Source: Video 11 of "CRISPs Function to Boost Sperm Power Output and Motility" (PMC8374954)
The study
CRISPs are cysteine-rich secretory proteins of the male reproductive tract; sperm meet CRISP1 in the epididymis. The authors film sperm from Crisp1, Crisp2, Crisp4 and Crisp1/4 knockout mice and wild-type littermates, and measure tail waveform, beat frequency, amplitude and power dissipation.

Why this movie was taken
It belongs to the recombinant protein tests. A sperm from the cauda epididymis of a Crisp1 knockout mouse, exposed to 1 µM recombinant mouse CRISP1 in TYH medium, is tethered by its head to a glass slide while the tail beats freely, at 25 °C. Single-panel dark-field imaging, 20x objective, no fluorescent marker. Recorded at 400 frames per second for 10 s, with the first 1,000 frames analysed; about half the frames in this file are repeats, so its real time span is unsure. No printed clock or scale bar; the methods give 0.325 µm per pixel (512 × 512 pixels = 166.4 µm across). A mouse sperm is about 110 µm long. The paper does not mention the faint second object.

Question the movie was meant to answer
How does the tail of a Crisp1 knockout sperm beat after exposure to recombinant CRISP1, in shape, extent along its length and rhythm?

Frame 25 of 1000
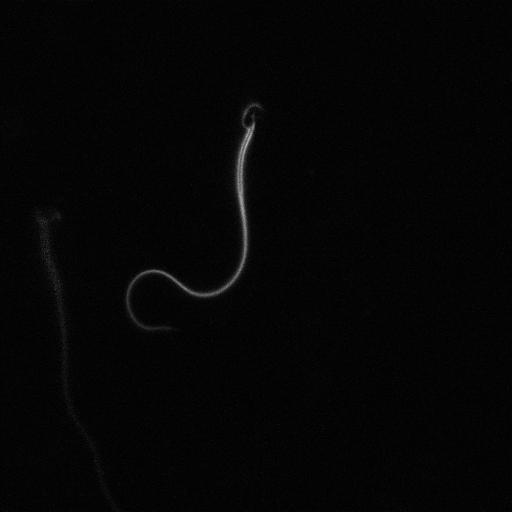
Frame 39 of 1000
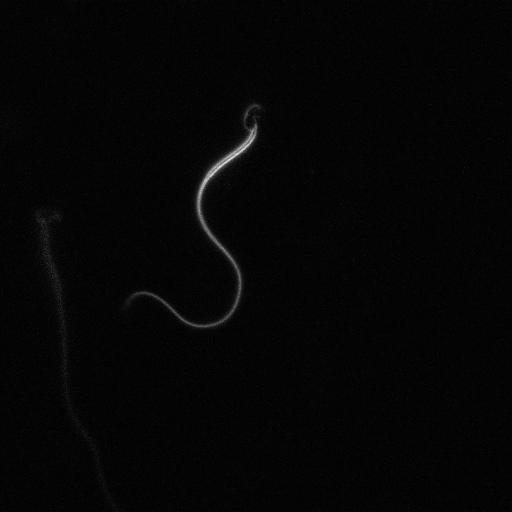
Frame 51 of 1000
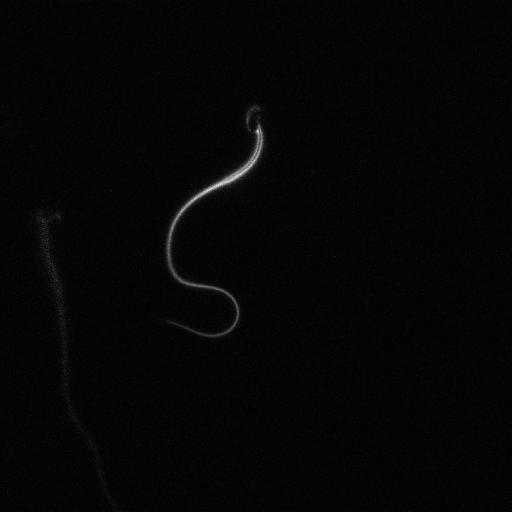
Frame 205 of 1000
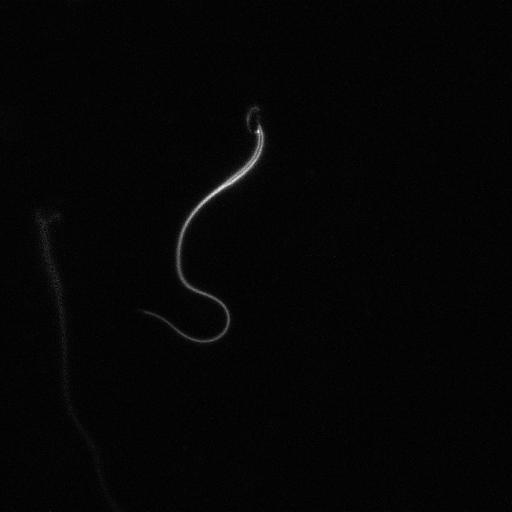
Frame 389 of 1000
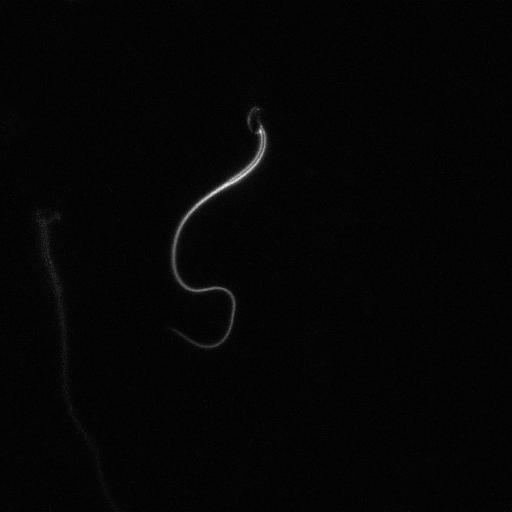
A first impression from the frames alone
Two-beat lapse in which a neck bend has already formed but stays parked in the midpiece, with a shallow, fast beat just before it. The kymograph shows two consecutive cycles, starting near frames 236 and 306, with a flattened plateau where all others have a peak. In the first, the tail seems to rise, fall back slightly and then hold until about frame 268 before sweeping out. At frame 257 the strong neck bend is already present, yet the proximal tail ahead of it is unusually straight, so the delay appears to lie in launching the bend along the tail more than in making it. The descending sweep afterwards keeps about its usual slope, so the added time sits in one phase of the beat. The beat starting near frame 190 is already shallow but short (about 46 frames), so the fault may have begun one beat before the slow cycles. One reading is that the bend ahead must reach some curvature or load before dynein switching is handed on. A brief calcium change or contact at the tether are alternatives.

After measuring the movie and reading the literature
Sperm tail bend briefly sticks near the neck
In 2 of 18 beats, one after the other, a tethered mouse sperm formed its neck bend but held it over the midpiece for about 1.6 to 2.4 times the usual time before releasing it at near-normal speed, and one untreated wild-type sperm did the same in 2 of 26 beats, while no other cell of the five that could be scored gave a clear case.

The cause of this event cannot be tested here: the movies show shape, not calcium, dynein activity or load. What can be tested is where and when the beat is delayed.

A mouse sperm tail makes a bend at the neck, passes it along the midpiece and sends it to the tip, alternating sides. In this movie 2 of 18 scored beats, one after the other, depart from that. I traced the tail in every kept frame and mapped its curvature. In sixteen other beats the neck bend goes from 12 to 30 µm in 12.1 ± 1.4 frames; in the lapses it takes 29 and 20. Other processing choices pick the same two beats, though subtracting mean curvature shrinks the values to 23-24 and 16-17 against 10.5. The first late bend starts on time, then is held. The neck curls more than in any other beat, and mainly that half of the cycle lengthens. Beyond 30 µm travel is normal to slightly slow. The wave ahead keeps its speed during the first hold, which argues against frame repeats; kept frames hold no duplicates.

The first reader was right about release being delayed. The proposed earlier warning beat is not specific: equally shallow beats are followed by nothing. The threshold-curvature idea fits this cell (rho -0.68) but none of the other four scored cells significantly.

The same lapse appears in Video 1, an untreated wild-type sperm, in 2 of 26 beats (neck half-cycles 35 and 34 against about 17), with two weaker ones, so it may be graded. There the released bends are also about 20% slower distally, and only one lapse has the strongest neck curvature. Videos 3 and 5 have none; Video 12 has one unverified candidate at its start; Video 9 could not be scored. So 2 of 5 scoreable cells show it. Failed CRISP1 rescue is not needed to explain it, but one cell per condition cannot show whether CRISP1 changes its rate.

The best explanation, inferred, is a spontaneous one-sided delay of dynein switching at the base. Calcium or a tether change remain possible; larger head rocking looks like a result.

The source text read, Figures 1, 3 and 6 and Supplementary Figure 6 show averages and shape loops, not single-beat timing. The nearest opened paper shows Ciona sperm with calaxin inhibited making a basal bend but failing at the next. What is left as new is a brief, recovering, located version in two intact mouse sperm, found in no paper in a limited open-access search.

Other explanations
1. Repeated or uneven frames. For: the file has repeats and a glitch at 361-365. Against: no duplicates among kept frames; the distal wave keeps its speed during the hold. <3%.

2. The bend ahead must reach a threshold curvature (first reader). For: in the main cell weak opposing bends go with slow transit (rho -0.68; -0.55 without lapses) and both lapses have the weakest. Against: bends of 0.040-0.041 rad/µm launch in 9-15 frames; the Video 1 lapse at 188 follows an above-median bend (0.038); not significant in the other 4 scored cells. About 15% as sole cause.

3. Brief calcium rise, for example through CatSper. Untested: no calcium signal recorded. For: one-sided, over two consecutive beats. Against: gone within about 0.3 s; also in an untreated wild-type cell. About 15%.

4. Change at the tether. Untested directly. For: head rocking was largest in the lapses (about 2.5 px against 1-2). Against: smooth, same baseline afterwards, so probably a consequence. About 10%.

5. Incomplete CRISP1 rescue. Against: same lapse in one untreated wild-type cell, none in the one Crisp1 knockout opened (17 beats). One cell per condition cannot settle whether CRISP1 changes the rate. About 5%.

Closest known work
Nearest: PMC10061002 (opened by passages). In demembranated Ciona sperm, inhibiting calaxin leaves the first basal bend but suppresses the following reverse bend; the authors tie this to dynein switching. Same: a basal bend made while the next opposite bend fails or is late. Left as new: spontaneous, brief and recovering, in two intact mouse sperm, with its position measured.

PMC7616081 (opened by passages): Chlamydomonas interbeat intervals fluctuate, and waveform noise peaks at stroke transitions. Same: variability at a switch. Differs: organism; no held bend located along a sperm tail.

PMC8159377 (opened by passages): tethered mouse sperm, same method; beating periodic but noisy. Differs: no individual lapse in the passages read.

PMC4354980 (opened by passages): transient attachment and rolling of mouse sperm. Differs: changes of orientation, not a held bend.

PMC10063217 (not opened, search abstract only): curvature-regulation model with hysteresis.

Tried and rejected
Frame repeats. Uniform slowing of the whole beat, the reader's own refuter. Frames 190-236 as a specific precursor. Threshold curvature as a general rule (this cell only). Failed CRISP1 rescue as the needed cause.

Against my reading: smaller effect after mean subtraction; slower distal travel after Video 1 lapses; smoothing-dependent wave-ahead timing at Video 1's second lapse; over-curvature in only one of two Video 1 lapses; intermediate Video 1 beats; and neck curvature not predicting dwell significantly in the main movie (rho 0.33, p 0.19) or Video 12, though positively in Videos 1, 3 and 5. One flagged beat at the start of Video 12 was not checked in frames. Video 9 timings were erratic and not used. One tracing run gave no output and was redone.

